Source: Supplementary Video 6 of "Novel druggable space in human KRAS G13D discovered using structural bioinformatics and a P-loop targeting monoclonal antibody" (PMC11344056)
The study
The authors work on the cancer protein KRAS carrying the G13D mutation. They made a monoclonal antibody, 4B8, against its P-loop region and study the antibody with structural, binding and cell experiments.

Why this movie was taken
It belongs to the microscopy of 4B8 in HCT 116 cells, a human colorectal cancer line with KRAS G13D. In the methods, cells were given 10 µg/ml 4B8 labelled with Alexa Fluor 488 and 75 µg/ml pHrodo Red dextran (a macropinocytosis marker) for 24 h, washed, stained with Hoechst 33342 (DNA) and CellMask Deep Red (plasma membrane), and imaged at once on a Zeiss LSM 980 with Airyscan 2 (about 120 nm resolution). The colours are not labelled: green is probably 4B8, blue Hoechst and magenta CellMask; whether and in what colour dextran is shown is unsure. Single panel, scale bar 5 µm. No clock is printed, and it is not stated whether the frames step through time or depth. White arrows are overlaid; their meaning is not given.

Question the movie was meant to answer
Where is the labelled antibody found relative to the cells and the other markers?

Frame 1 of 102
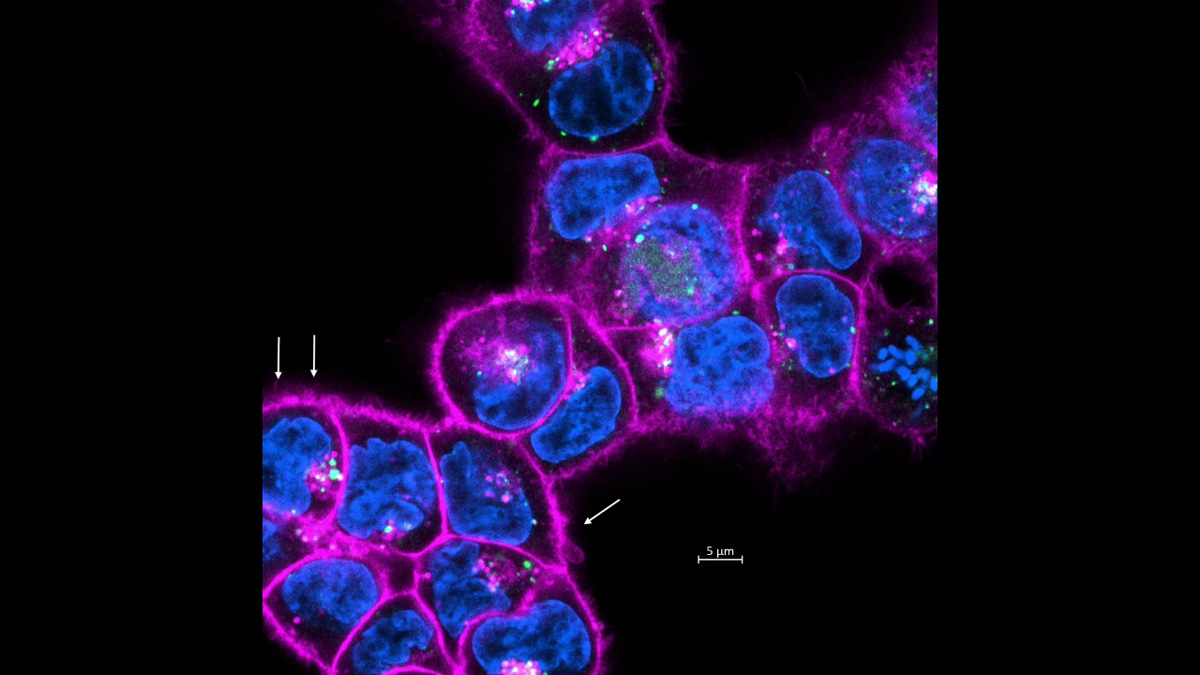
These HCT 116 colorectal cancer cells carry KRAS G13D, a Ras protein that normally works on the cytosolic face of the plasma membrane. An antibody added outside must therefore enter the cell and leave its vesicles to reach it. In other Ras-mutant cells, active Ras promotes ruffling and macropinocytosis, in which folds of membrane close over gulps of fluid that then mature and acidify toward lysosomes. The experiment asks where 4B8 lies after 24 h of such access.

The cells form a cohesive epithelial colony, with CellMask tracing tight cell-cell borders and fine, ruffled or finger-like protrusions on free edges. The arrows point to such edges, one near a hollow membrane loop about 2 µm across that may be a forming cup or a bleb. The probable 4B8 signal is mostly intracellular and punctate. Many puncta crowd beside nuclei among membrane-dye-positive vesicles, suggesting late endosomes or lysosomes. No signal separate from the three other stains can be assigned to dextran, so it is probably not displayed. Little 4B8 marks the plasma membrane, so most visible antibody is probably still enclosed. One cell has a diffuse, horseshoe-shaped haze within its nuclear outline, which could be antibody in the nucleus, cytoplasm in a nuclear fold, or background. Another cell, at the colony's cropped edge, is in mitosis, its chromosomes condensed and its 4B8 puncta scattered rather than clustered.

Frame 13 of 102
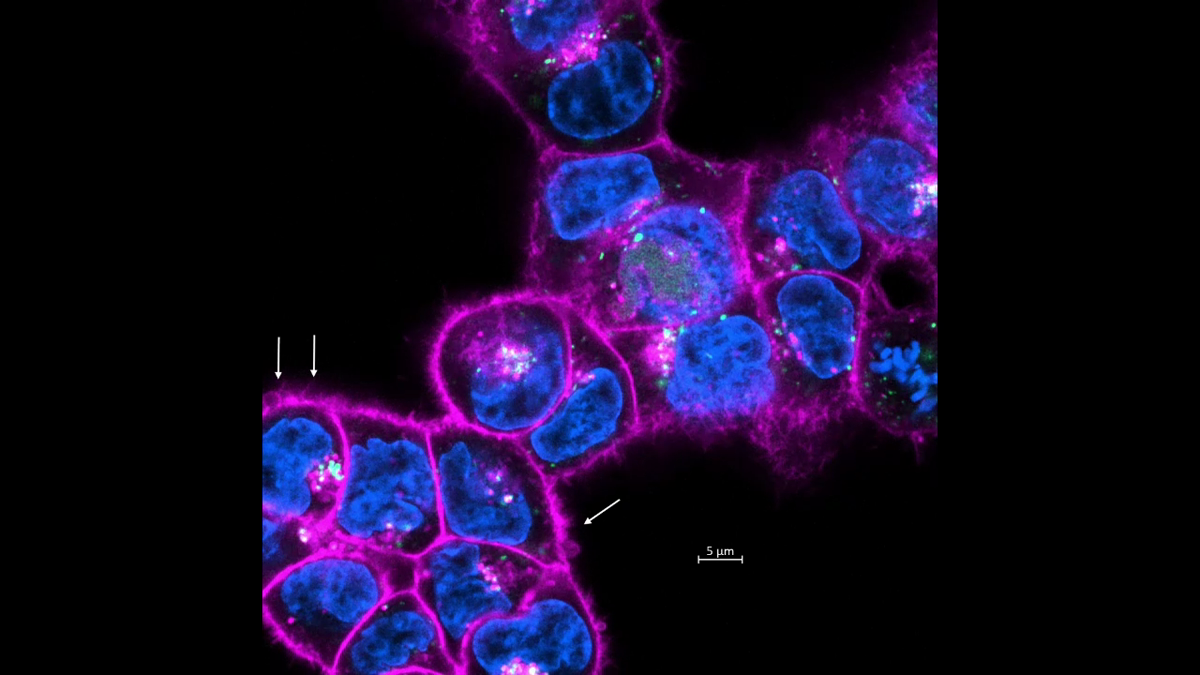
The cells keep their 4B8 in two kinds of compartment that behave differently. Small peripheral puncta change place or drop out of the plane: the elongated one beside the upper cell's nucleus is gone, and others appear near that cell's border. The larger perinuclear clusters hold their positions. Nuclei and cell borders barely change, so these frames more likely step through time than depth. Endosomes carried on microtubules, feeding into a juxtanuclear lysosomal pool, would probably behave this way, though no punctum can be followed into a cluster.

The haze over one nucleus stays put, so it is unlikely to be passing vesicles, but whether it is nuclear antibody remains open. The mitotic cell's chromosomes shift and look more clumped without separating, and its puncta remain scattered.

At the arrowed free edges, the membrane loop shrinks and another is clearer under the leftmost arrow. This indicates active membrane, but no 4B8 is visibly enclosed, so blebs remain as likely as macropinocytic cups.

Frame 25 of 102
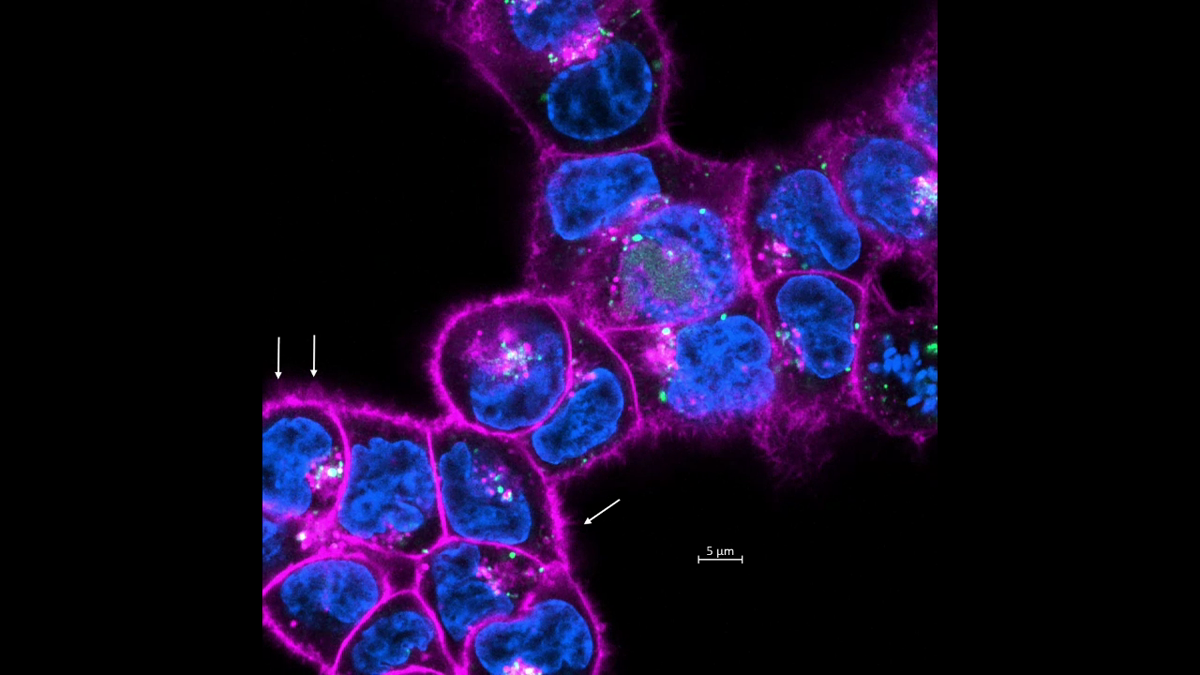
The cells keep reshuffling their internalised 4B8 while their architecture stays fixed, so the antibody probably still sits in moving vesicles. I said the perinuclear clusters hold their positions. As clusters they do, but their individual vesicles rearrange: more 4B8 puncta appear among membrane-dye vesicles in the nuclear hollow of the cell by the lower arrow, while the bright group beside the leftmost nucleus becomes slightly less intense. Fusion, short-range transport or slight vertical movement could each do this. A dim spot beside one lobed nucleus also brightens, but accumulation cannot be separated from a vesicle entering focus. The haze does not move.

In the mitotic cell, the chromosomes shift as separate rods without an aligned plate, which suggests prometaphase. Its 4B8 stays mostly scattered, with one brighter patch near its edge.

At the free edges, the cells raise and withdraw membrane quickly. The loops by the leftmost arrow and below the lower arrow are both gone by 19, when a dome about 2 µm wide stands under the second upper arrow; by 25 it has faded to a faint outline. The arrows may therefore mark sites of such transient protrusions. The dome holds no visible 4B8, and none of these structures leaves a 4B8-filled vesicle behind. Short-lived blebs or closing cups would both fit, so uptake is still not shown.

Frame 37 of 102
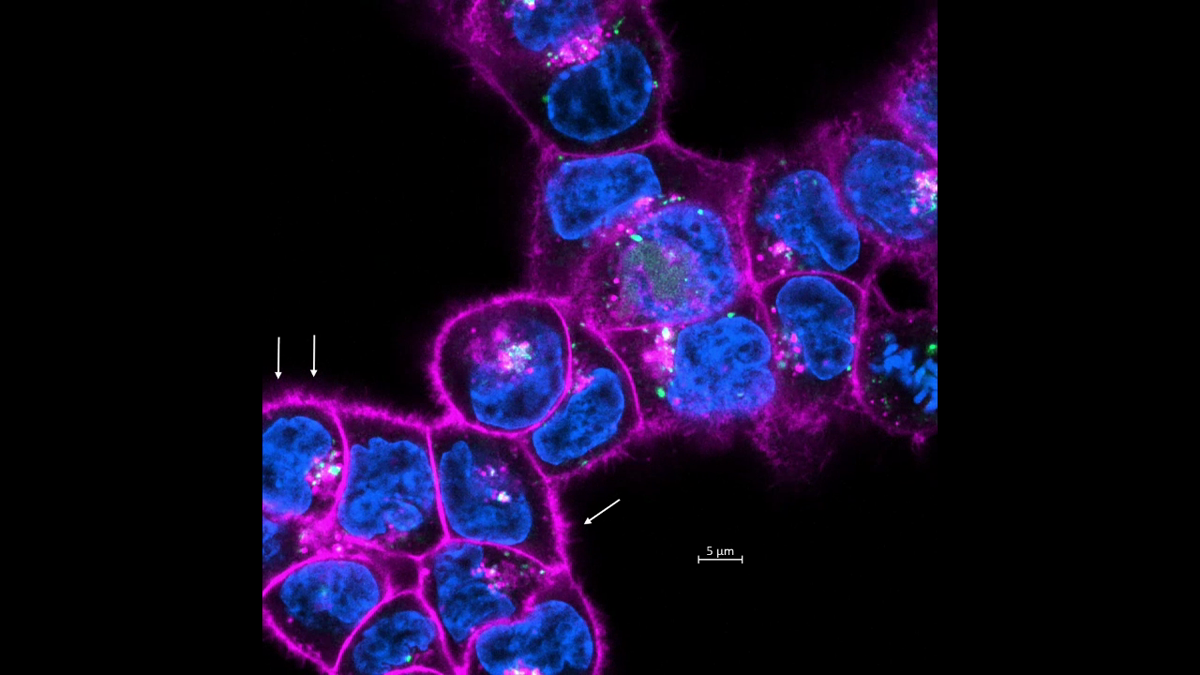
The cells are moving 4B8 between positions rather than steadily accumulating it at one site. In the cell by the lower arrow, the 4B8 gathered in the nuclear hollow falls by about half at 31 and largely recovers by 37, now mostly in one compact, dye-positive body. Vesicles joining and leaving the group, or crossing the imaged plane, would do this better than steady delivery. In the rounded neighbour, spread-out puncta draw into a tighter patch. Meanwhile a short row of puncta builds up between two nuclei above the haze, as vesicles sharing a microtubule track might, though entry from another depth would look similar. Several larger puncta beside nuclei barely move, and may be bulky or tethered lysosomes.

A faint spot brightens inside one nuclear outline at the colony's lower left. A vesicle over the nucleus or in an envelope fold is likelier than nuclear antibody. The haze persists in place.

The mitotic chromosomes shift without separating, still consistent with prometaphase, and its 4B8 remains mostly scattered, apart from the patch near its edge. The arrowed edges stay fringed with protrusions, with no visible 4B8 uptake.

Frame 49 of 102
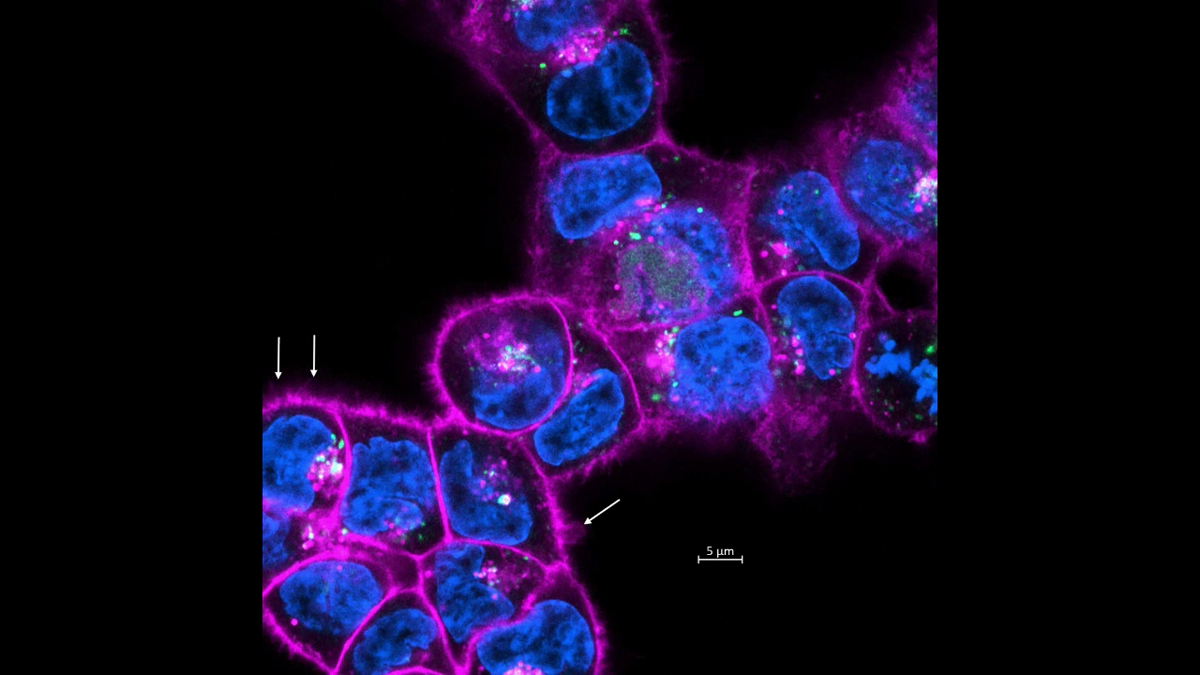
The cells now show local gains of 4B8 beside two nuclei, while the signal across the colony barely changes. In the leftmost cell, 4B8 in the perinuclear cluster rises by about 60%. In the adjoining cell, 4B8 puncta collect at and over a folded lobe of the nucleus. Vesicles converging on the juxtanuclear pool would do this, but so would vesicles moving into the plane. A nearby change makes that alternative serious: the lobed nucleus opens a sharp cleft where only a faint line showed before, which could be real reshaping or slight focal drift into an existing fold.

Elsewhere, 4B8 is sorted without net gain. The row of puncta above the haze breaks up into scattered spots, and a punctum that had held at the lower rim of the lobed nucleus dims and shifts about 1 µm. In the lower-arrow cell, puncta spread again through the hollow around a compact bright body.

The spot inside the lower-left nucleus fades, favouring a passing vesicle over stable nuclear antibody. The haze looks slightly broader. Hoechst there is about half that of the same nucleus elsewhere, so a cytoplasmic pocket indenting the nucleus is plausible, as is autofluorescence.

The mitotic chromosomes bunch more closely, without a clear plate or anaphase. At the lower arrow, the cell pushes out a faint lobe about 2.5 µm wide without visible 4B8: a ruffle or bleb, not demonstrated uptake.

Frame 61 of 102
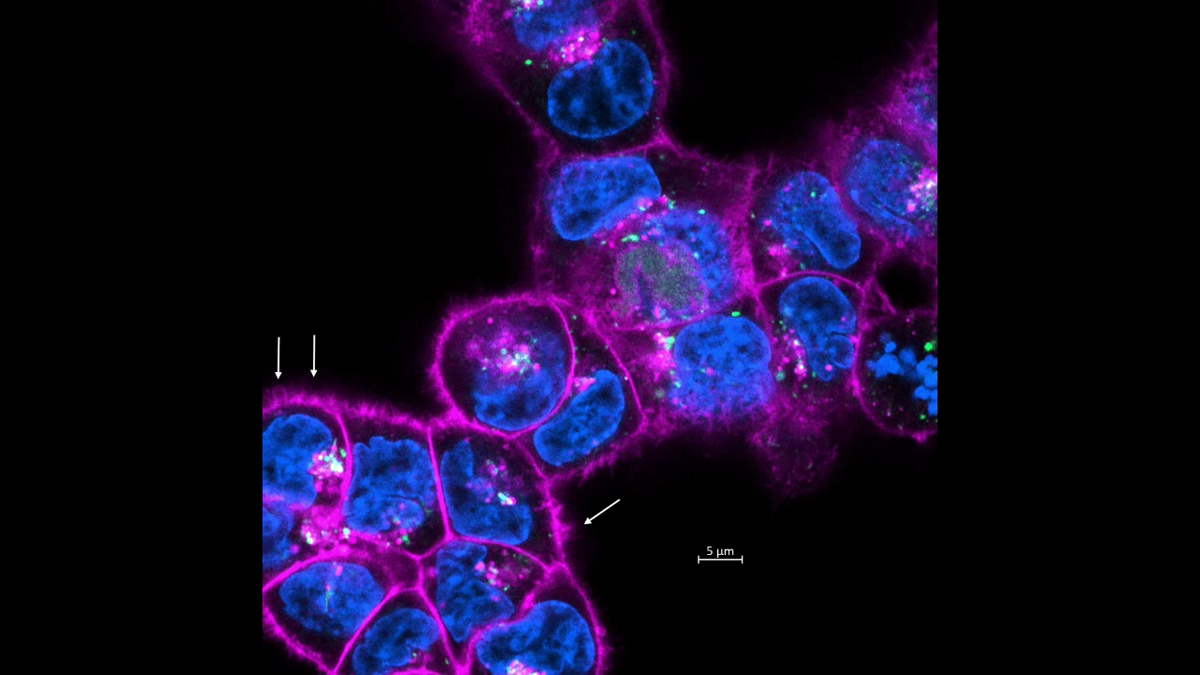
The cells continue to rearrange their 4B8-containing vesicles without releasing visible antibody into the cytoplasm, and some now appear far from nuclei. In the thin membrane sheet at the free edge between the round nucleus and the mitotic cell, 4B8 puncta increase from about two to seven, while its ridged surface gives way to a smoother, slightly wider sheet. Outward transport or local uptake could place vesicles there; so could the plane dropping from surface ruffles into the sheet.

In the cell beside the lower arrow, a compact bright spot draws out into a short chain of puncta, and the bright cluster at the colony's right edge loosens. Beside the leftmost nucleus, the cluster tightens without gaining signal. Such opposite changes fit local clustering and dispersal better than a focus shift alone. A punctum at the border above one round nucleus barely moves, so it may be tethered.

In the lower-left nucleus, 4B8 returns first as a spot, then as a streak about 3 µm long with membrane-dye spots along the same line. I favoured a vesicle merely passing over; a groove or envelope channel holding vesicles now seems likelier, as late endosomes enter envelope invaginations in other cancer cells (PMC5362417). The haze elsewhere persists.

The mitotic chromosomes remain unaligned, with a bright 4B8 punctum near the cell edge. The lower-arrow lobe retracts, again leaving no visible antibody-filled vesicle.

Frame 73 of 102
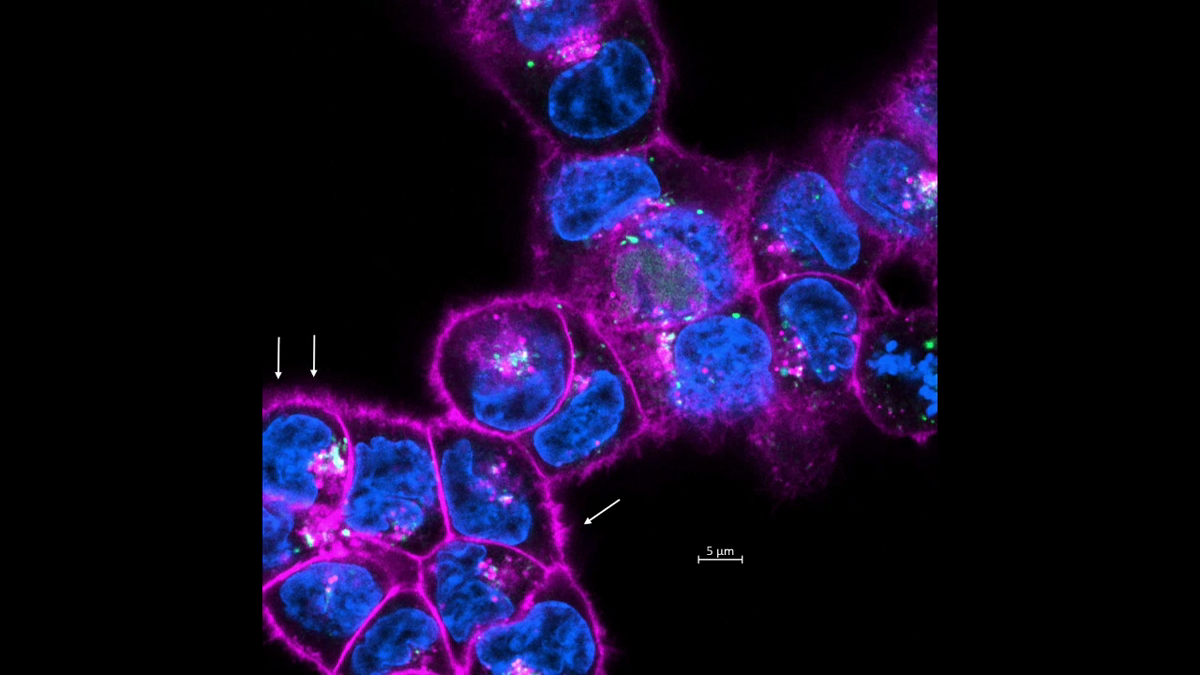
The cells keep shuffling antibody among vesicles that differ in content. The 4B8 punctum at the border above the round nucleus stays put and shows little membrane dye, while clusters beside the lobed nucleus mix 4B8-rich, dye-rich and overlapping vesicles. CellMask was added only after the 24 h of antibody loading, so dye-rich vesicles may be recently internalised membrane and 4B8-only ones older cargo. Dextran shown in the same hue as CellMask would offer another reading, but the dye-rich vesicles match the plasma membrane's hue, so the membrane dye alone can explain them.

Above the haze, the drawn-out 4B8 puncta shorten into one compact body, by clustering or fusion. The lower-arrow cell's chain also compacts, then dims, as vesicles disperse or leave the plane. In the lower-left nucleus, the 4B8 streak persists but shortens, to about 2 µm, below a larger dye-positive spot, which supports a vesicle-filled groove. The haze is unchanged.

In the mitotic cell, the chromosomes form a more continuous band, perhaps beginning to congress, but the cell is cut off by the image edge and shows no anaphase. The arrowed edges still show no antibody uptake.

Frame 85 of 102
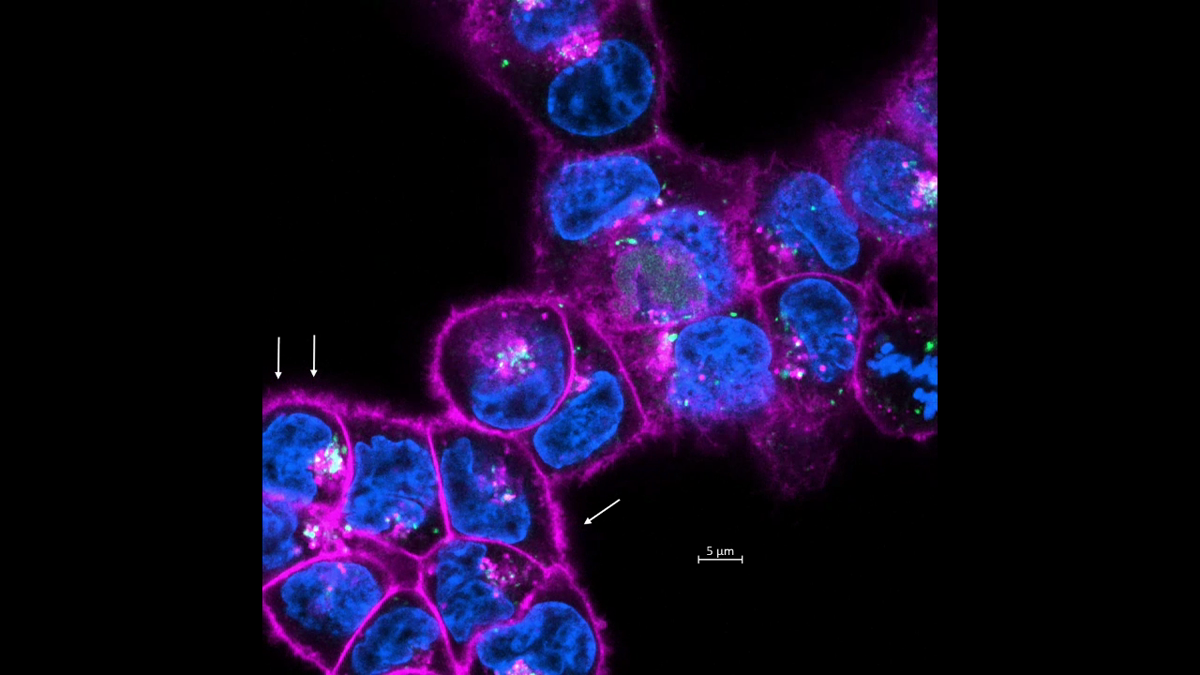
The cells carry 4B8 vesicles outward as well as inward, so the juxtanuclear pool is probably not a one-way sink. In the upper cell, what looks like the same punctum shifts about 3 µm away from the nucleus, fainter and more spread out partway. Kinesin-driven transport along microtubules could do this, as lysosomes move both ways on these tracks in other cells (PMC9452499), though replacement by another vesicle cannot be ruled out. A pair of 4B8 puncta also appears below the lobed nucleus, and one member then lies nearer the free edge. Beside the leftmost nucleus, by contrast, the clustered 4B8 rises by about a fifth, so local gathering continues there.

Beside the round nucleus, a 4B8-rich body stands out beside the dye-rich cluster. It carries some membrane dye, more than the border punctum above that nucleus, so cargoes grade from separate to mixed. The border punctum dims but stays put, still consistent with tethering.

In the lower-left nucleus, the 4B8 streak fades while dye-positive spots remain, one moving to the nuclear margin. Antibody-carrying vesicles leaving a groove that still holds others would explain this better than stable nuclear antibody or a simple loss of focus. The haze persists.

The mitotic chromosomes keep their band, without anaphase. The lower-arrow edge smooths as its protrusions flatten, with no visible antibody uptake.

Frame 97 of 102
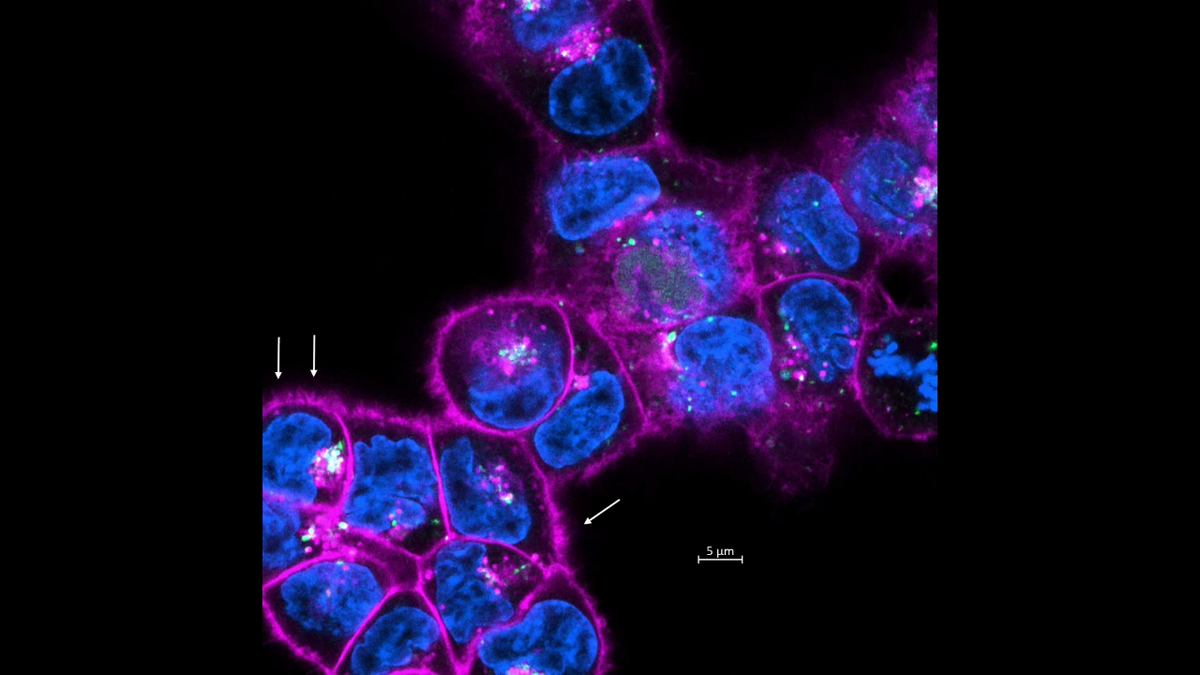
The cells still handle 4B8 as vesicle cargo, with no sign of it spreading into the cytoplasm. I read the punctum at the border above the round nucleus as tethered; it now leaves that site and a similar one sits about 2.5 µm away at the nuclear rim, so any tether was temporary. In the upper cell, the outlying punctum dims at 91, when a second faint spot lies close to where the outward shift began; both are gone by 97. Two vesicles moving through depth now explain that shift about as well as one travelling outward, and neither leads to visible release. Beside the leftmost nucleus, the 4B8 cluster stays bright and gains slightly.

Beside the lobed nucleus, 4B8 puncta line up along the nuclear margin. Below them, a stationary body about 1 µm wide shows a mottled, ring-like 4B8 pattern, as a large endosome or lysosome with uneven contents might. In the right-hand cell, short 4B8 streaks cross the nuclear outline; tubular endosomes over the nucleus or in its folds are likelier than nuclear antibody.

The haze persists unexplained, the mitotic band has not separated, and the arrowed edges show no 4B8 uptake.

